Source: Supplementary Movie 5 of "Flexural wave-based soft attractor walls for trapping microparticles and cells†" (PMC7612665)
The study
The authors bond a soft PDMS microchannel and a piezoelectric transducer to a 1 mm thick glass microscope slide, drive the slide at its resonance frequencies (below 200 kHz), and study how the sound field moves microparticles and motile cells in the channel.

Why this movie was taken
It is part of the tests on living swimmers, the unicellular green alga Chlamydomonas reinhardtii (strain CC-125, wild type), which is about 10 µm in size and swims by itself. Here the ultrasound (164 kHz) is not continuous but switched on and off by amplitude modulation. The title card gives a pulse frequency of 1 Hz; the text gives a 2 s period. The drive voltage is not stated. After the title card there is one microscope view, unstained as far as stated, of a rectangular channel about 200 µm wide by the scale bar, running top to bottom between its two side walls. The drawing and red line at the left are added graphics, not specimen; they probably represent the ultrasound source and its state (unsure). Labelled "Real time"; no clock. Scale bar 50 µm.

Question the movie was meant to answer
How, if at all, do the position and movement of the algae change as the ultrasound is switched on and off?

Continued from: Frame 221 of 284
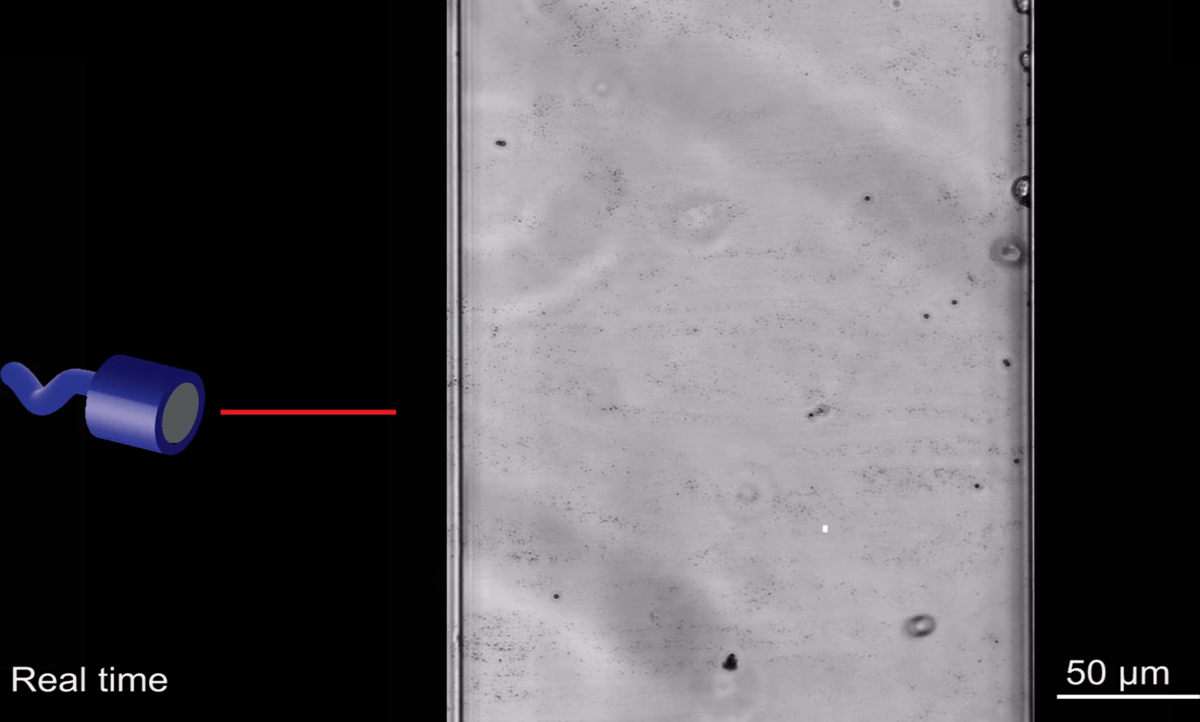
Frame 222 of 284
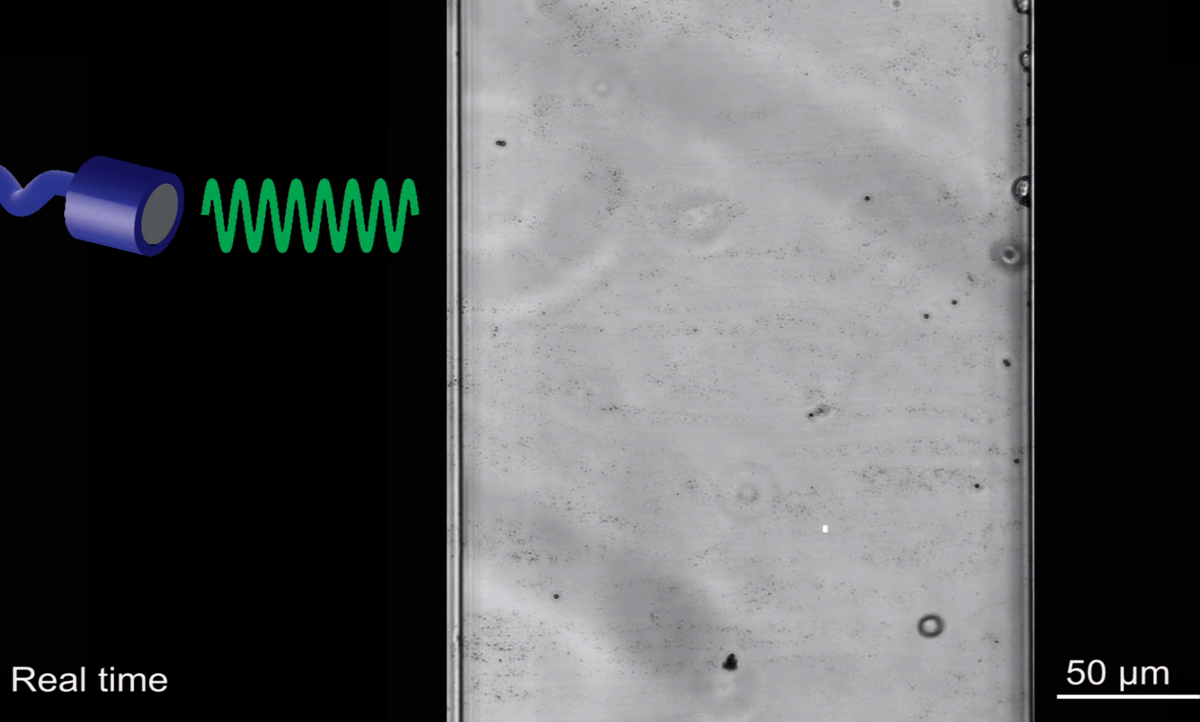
The drawn wave returns about four frames after the stuck debris began to blur, so recapture is probably already under way. The lower alga moves straight toward the usual wall, from about 39 to 35 µm away, continuing the turn it made just before the wave appeared. At 30 frames per second that is roughly 110 µm per second, so swimming alone could do it. The cell also changes from oval to round, probably tilting toward the viewing axis. A cell pointing that way gains little sideways travel from its flagella, so an acoustic or streaming push is plausible, though it may have swum most of this step before tilting.

The upper cell stays about 8 µm from the wall, moving only 1 µm, as expected of a cell already captured. With the restart placed by the debris rather than the drawing, its fast approach belongs to the sound.

The drawn switch-ons are 65 frames apart, but those marked by the debris are about 60, or 2.0 s, the stated period. The lower cell, starting farther out, is the slower and more telling case to follow.

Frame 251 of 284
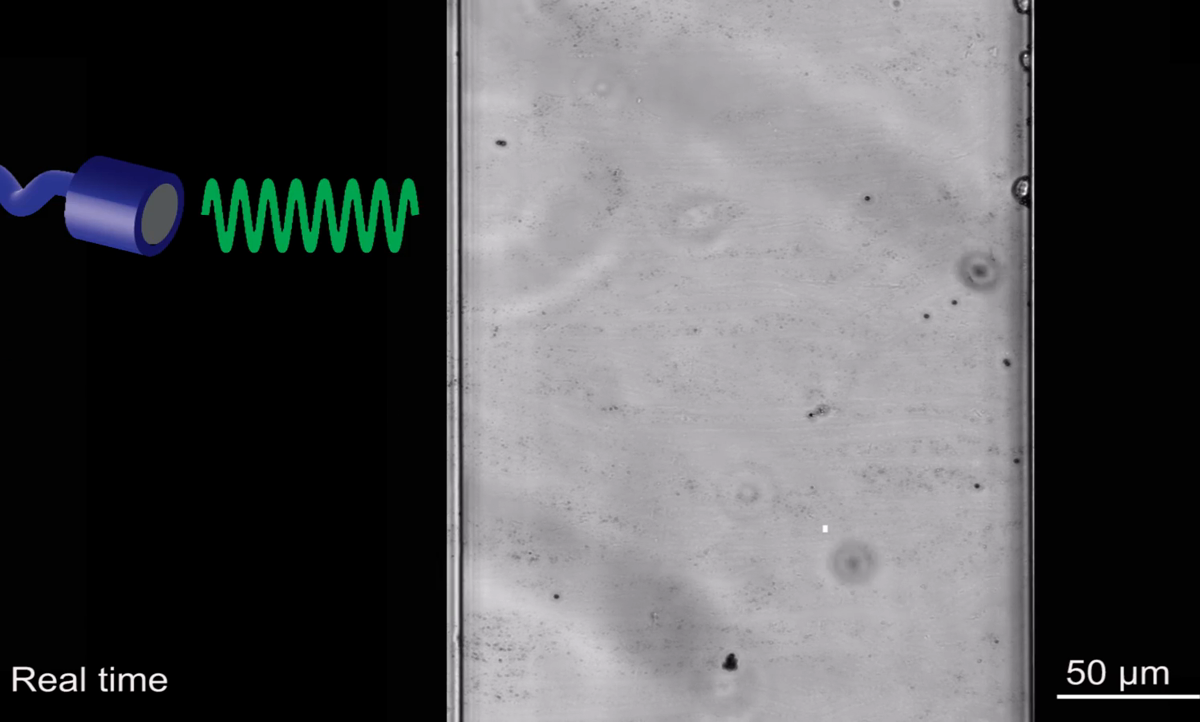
The sound brings the lower alga to the wall as well, but its capture does not last. In the first eight to ten frames it travels from about 35 to 8 µm from the usual wall, near 80-110 µm per second at 30 frames per second, still within swimming range. The upper cell is already there. Both defocus soon after the sound returned, as at the previous recapture. The stuck debris blurs too, so part of this is a focus shift of the device, but the cells blur far more, which still suggests a vertical acoustic force or streaming.

Both then linger within about 15 µm of the wall until the lower cell departs, some six frames before the debris begins to sharpen, so probably with the sound still on. It moves about 34 µm inward in five frames, about 200 µm per second, and becomes very blurred. Its outward travel then drops below about 60 µm per second within a few frames of the debris starting to sharpen, leaving it near 63 µm. Movement this fast that fades with the sound suggests streaming carried it outward at another depth, much like the two loops in the previous cycle; a burst of swimming remains possible.

The upper cell starts outward only as the debris sharpens, from about 11 to 19 µm, while the wave is still drawn. This is probably release, not a second escape.

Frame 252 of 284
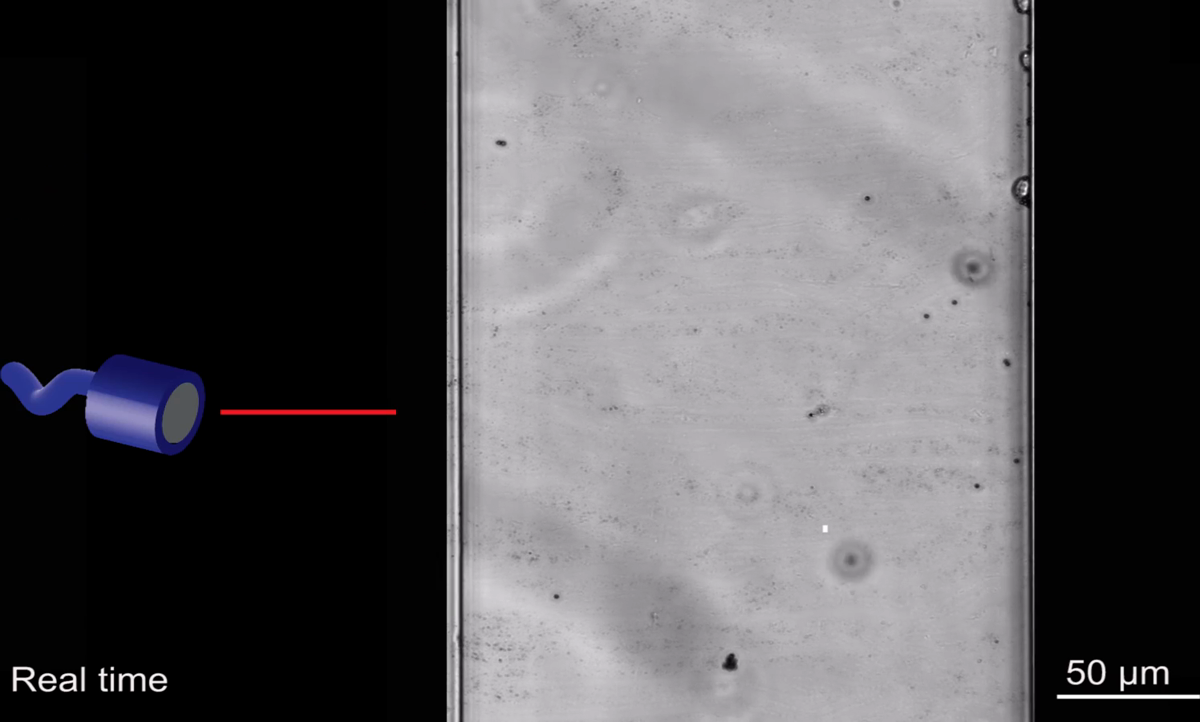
The drawn wave goes flat for the third time, about four frames after the stuck debris began to sharpen, so the algae have probably been free since then and neither changes course in this one frame. The upper cell moves about 2.5 µm inward and up-channel, to roughly 20 µm from the usual wall. This continues the drift it began when the debris turned, so it is a timely release even though it started before the drawing changed. The lower cell, already about 62 µm out, shifts only about 1 µm. At 30 frames per second these steps are about 75 and 35 µm per second, well within swimming range, and the lower cell's pause contrasts with its fast outward run while the sound was on.

Both cells remain defocused, as expected if they were displaced in depth: without the push they stay at that depth until they swim or sink back. Some refocusing should come from the device itself, since the debris is sharpening too, so only a change larger than the debris shows would support sound-driven depth displacement.

The drawn switch-offs are 67 and 58 frames apart, but those marked by the debris are both about 60-61, or 2.0 s, as the text states.

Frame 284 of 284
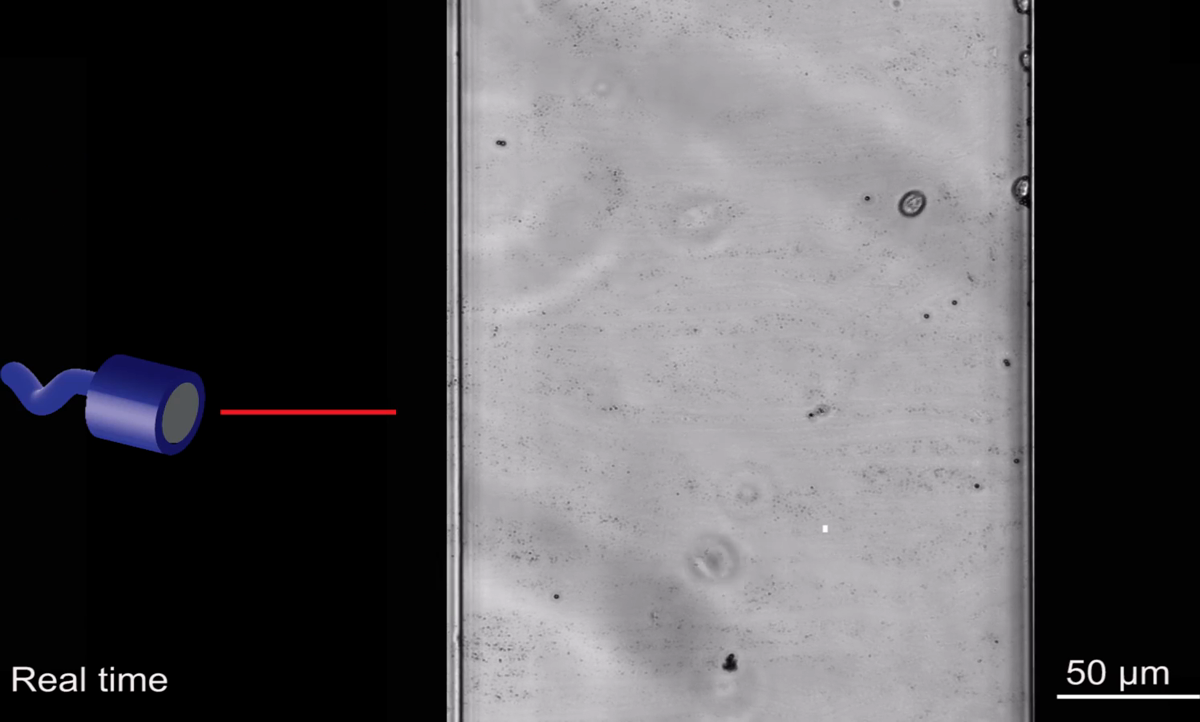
Both algae swim away from the usual wall during this flat-line phase, with the sound probably off. The upper cell moves from about 20 to 41 µm away, sharpens into an oval and climbs the channel at roughly 30 µm per second overall (at 30 frames per second). The lower cell goes from about 62 to 110 µm, just past the midline, with a turn on the way and a last stretch near 120 µm per second.

Both return to focus within about 11 frames. The stuck debris sharpens as well, but changes much less than the cells, so a real depth change probably adds to the shift of the device. Sinking, typically a few µm per second in other work, is too slow to explain it, so flagella probably drive it. The lower cell then defocuses again with the debris steady, so depth changes do not require sound.

Timing the sound by the debris, three onsets were each followed at once by a fast approach to the wall, reaching about 200-280 µm per second, while the flat phases show slower, separate, turning paths. Pulsed sound therefore probably gathers cells loosely at the wall and leaves motility intact once it stops. Release and capture are both supported, but only two or three cells were followed, and several left the wall region for a time with the sound on.

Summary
*Chlamydomonas* swims with two beating flagella (not resolved here), while sound can push its body passively through acoustic force or streaming. At this scale such motion stops almost at once when the drive ends, so sustained, turning travel afterwards points to flagella. Times assume 30 frames per second. The drawn wave only roughly tracks the drive: stuck debris blurs and sharpens in a regular cycle of about 60 frames (2.0 s, the stated period), probably because the device heats or bends. This dates the sound to about frames 96-126, 158-186 and 218-247.

When the sound first came on (3.2 s), one cell turned and dashed to the wall farther from the source, joining two already approaching; the three gathered loosely. With it off (to 5.3 s) two swam inward and the third left view. The second onset drew both back, one from nearly 50 µm; that cell and a third then each looped about 40 µm inward and back. From 6.2 s two swam off separately. The third onset (7.3 s) turned both back to the wall, but one was swept out again before the sound stopped (8.2 s). Afterwards both moved away, to about 41 and 110 µm (9.5 s).

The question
With the sound on, algae turn toward a side wall and mostly stay within about 20 µm of it; with it off they leave on separate, turning paths, so motility survives. Tracked cells lay a median of about 10 µm from the wall with sound on and about 32 µm with it off. Capture follows each onset at once, peaking near 200-280 µm per second, while cells moved mostly below 170 with sound off and published swimming speeds are about 80-200 (quoted in PMC7006616). Release is supported by the differing paths, which argue against a shared flow. The hold is loose. Only two or three cells were followed and the drive timing is inferred. This movie has no sound-free control, but in the authors' movie S3 undriven cells spread across the channel and driven ones crowd toward both walls, so the single wall here probably reflects where these cells started.

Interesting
First, fast outward trips during sound were made by strongly blurred cells, two of which came back sharper, and one such run faded as the sound stopped. A streaming roll beside the wall may carry cells out at one depth and back at another, so the trap may be partly a circulation. Confidence is moderate to low: three trips, and swimming bursts could do the same. Track live cells, immobilised cells and flow-tracing beads in three dimensions.

Second, the algae defocused together after the sound came on. Part of this is a focus shift shared with stuck debris, but cells blur more, so sound may also displace them in depth. Confidence is low to moderate, as one cell defocused with the sound off. Measure height holographically against fixed beads.

Third, bodies changed between oval and round near some switches, suggesting that sound or flow tilts cells, or that they steer. Orientation would set which way thrust acts against the trap. Confidence is low, since similar changes occurred mid-phase, though the authors title movie S6 as rotation of cells near the wall at high amplitude. Image flagella at high speed across many switches, comparing wild-type with paralysed-flagella cells.

